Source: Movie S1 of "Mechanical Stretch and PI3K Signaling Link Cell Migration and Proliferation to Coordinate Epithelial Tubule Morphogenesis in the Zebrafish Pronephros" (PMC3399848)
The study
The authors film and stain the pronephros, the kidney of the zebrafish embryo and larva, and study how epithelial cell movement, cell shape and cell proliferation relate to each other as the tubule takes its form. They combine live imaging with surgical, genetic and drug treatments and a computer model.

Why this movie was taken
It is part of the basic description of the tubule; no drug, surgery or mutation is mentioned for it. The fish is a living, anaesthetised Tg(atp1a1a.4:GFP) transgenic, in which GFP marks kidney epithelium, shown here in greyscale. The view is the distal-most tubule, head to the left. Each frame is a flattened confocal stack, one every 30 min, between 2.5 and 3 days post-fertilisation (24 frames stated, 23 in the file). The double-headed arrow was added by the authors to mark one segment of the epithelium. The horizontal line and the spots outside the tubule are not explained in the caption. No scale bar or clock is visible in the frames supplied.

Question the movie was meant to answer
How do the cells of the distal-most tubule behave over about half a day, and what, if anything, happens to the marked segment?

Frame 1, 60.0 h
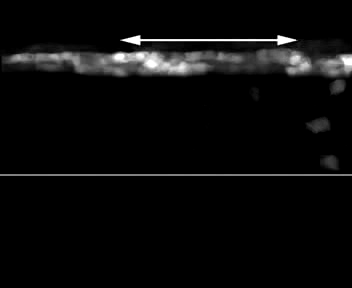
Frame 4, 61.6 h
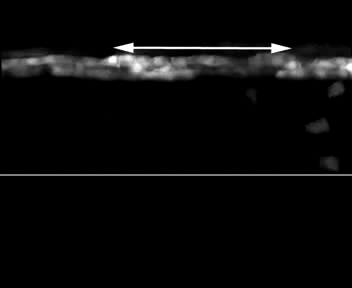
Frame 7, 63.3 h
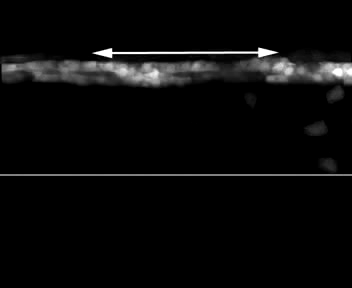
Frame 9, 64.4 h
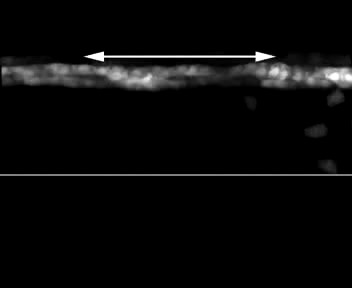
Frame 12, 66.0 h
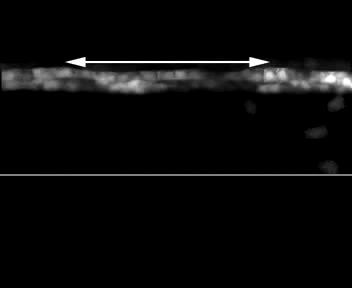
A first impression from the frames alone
The zone of fastest stretching may travel tailward through the epithelium. Frames: in roughly the first 4 h the tissue just ahead of the segment stretches several times more, in proportion, than the segment does. By 69.3 h the front cells and those just ahead move together at nearly constant spacing, while extension sits in the dim stretch and toward the tail end. By the end the tail-end cells are also separating from the cells nearest the cloaca. Inference: a strain front could move distally, with cells stretching and then stiffening or reaching a limit before passing the load on. That differs from a fixed gradient and could decide where stretch-sensitive responses such as division begin. The front region leaves the field early, so its later strain is not seen.

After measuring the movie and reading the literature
Kidney tubule stretch does not clearly travel tailward
In this film of one zebrafish kidney tubule the front part stretches early and then stops, but the tail part is already stretching at the start, so the film shows patchy stretch within an overall slowdown and not a clear wave moving toward the tail.

Limits first: this is one fish in one short field, and no second untreated distal-tubule movie exists among the files, so repetition cannot be tested. Tension and stiffening were not measured.

The distal tubule of the zebrafish pronephros is pulled headward, and head-side cells migrate faster than tail-side cells, so the tissue between them lengthens. The first reader proposed that the fastest lengthening moves tailward.

The ingredients are partly there. Ahead of the marked segment, the gap between a dark notch and the arrow tip grows from 52 to 69 px in about two hours and then stops, while the segment hardly changes (visible). Head-side stretch is near zero after frame 13, while the tail side still stretches. Drift along the tubule is at most about 2 px.

The order needed for a front is missing. In the first two hours 4 of 4 tail-side landmark intervals already lengthen, although only 2 of 4 reach about two standard errors; the field map agrees. The two tail-most material intervals start fast and slow down, where a front predicts the reverse. The centre of stretching moved 0.98 px/frame tailward. The same code gave -0.8 to 1.3 on three stationary synthetic movies and 5.6 to 6.2 on three with a front, so it could have seen one of that kind. Adding the head-side zone did not reveal a front-like run. Overall speed halves.

Some measurements lean the other way. Between halves, 3 of 3 head-side intervals lose stretch while 4 of the 7 others gain it, and the last three centroids rise. Two of the head-side tracks slip, and the upper-row tracks do not repeat the fall. A single fading profile explains 97.4% of velocity variance, between the synthetic cases, so it does not decide.

The mindbomb movie shows weak disordered strain; the drug-washout movie shows no clear order and later reverses. The paper reports stretch from unequal migration and a proliferation domain shifting headward. Its model, ported from Appendix S1, spreads stretch headward from the tubule-duct border. Backward-travelling waves are known in cultured kidney-cell sheets.

I conclude that this is the stretching the authors already describe, uneven in space and slowing with time. A slow or broad tailward hand-over is not excluded; I put it at about 12%. Nuclear tracking over a longer tubule in several fish would decide.

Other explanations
1. Single tailward strain front (first reader), about 12%. For: head-side stretch is early and ends; half-to-half comparison tilts tailward; the last three centroids rise. Against: tail-side stretch from the first window; the 2 tail-most material intervals slow down; centroid trend 0.98 against 5.6-6.2 px/frame for synthetic fronts; zones do not peak in order. Slow or broad fronts were not simulated.
2. Head-side zone reaches a limit or loses its pull, without travel, about 13%. For: x 40-110 falls to about 0 while x 250-325 ends at 1.7 %/frame. Against: that zone holds different cells early and late, and the synthetic shut-off kept about 99% one-profile variance against 97.4% in the real movie. No tension was measured.
3. Measurement artefact as the whole cause (left edge, overlapping layers, compression), about 5%. For: edge matches fail. Against: the early head-side stretch is visible directly.
4. Headward spread from the tubule-duct border, as in the authors' model. No headward centroid drift in S1; the border may lie outside the field.

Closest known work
Nearest: PMC3399848 (source, opened): same movie; stretch from unequal migration and a headward shift of proliferation. It does not map stretch in time. Left as new: only the timing detail that head-side stretch lasts about 2 h before stopping, in one fish.
PMC5069491 (passages opened): earlier pronephros; caudal pull by the compacting distal segment, stretched cells, stretch-linked proliferation. Different stage and direction; no travelling front in the passages read.
PMC5990758 (passages opened): MDCK kidney-cell sheets; velocity and density waves travel backward from the leading edge; it also describes Serra-Picamal's mechanical wave. Same kind of phenomenon as proposed; a cultured sheet with a free edge.
PMC7235313 and PMC4109844 (search abstracts only): migration waves; PMC7235313 starts at a leading edge.

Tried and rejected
Block matching with a search limit of 8 px/frame was clipped at the left in the first frames and redone with wider limits. Automatic ridge tracking merged neighbouring cells on many tracks; only cleaner tracks were used, and even these slip in places (L84d, U180), with short intervals jumping by several %/frame in opposite directions. Upper and lower rows were matched separately; profiles are broadly alike, but some intervals differ between rows. The one-profile variance test did not separate the models. S13 centroids in the last two windows are not used because the tissue there moves tailward or hardly at all. The first version of this report called S13 strain headward; its centroids (282, 247, 275) do not show a clear direction, so that is withdrawn.

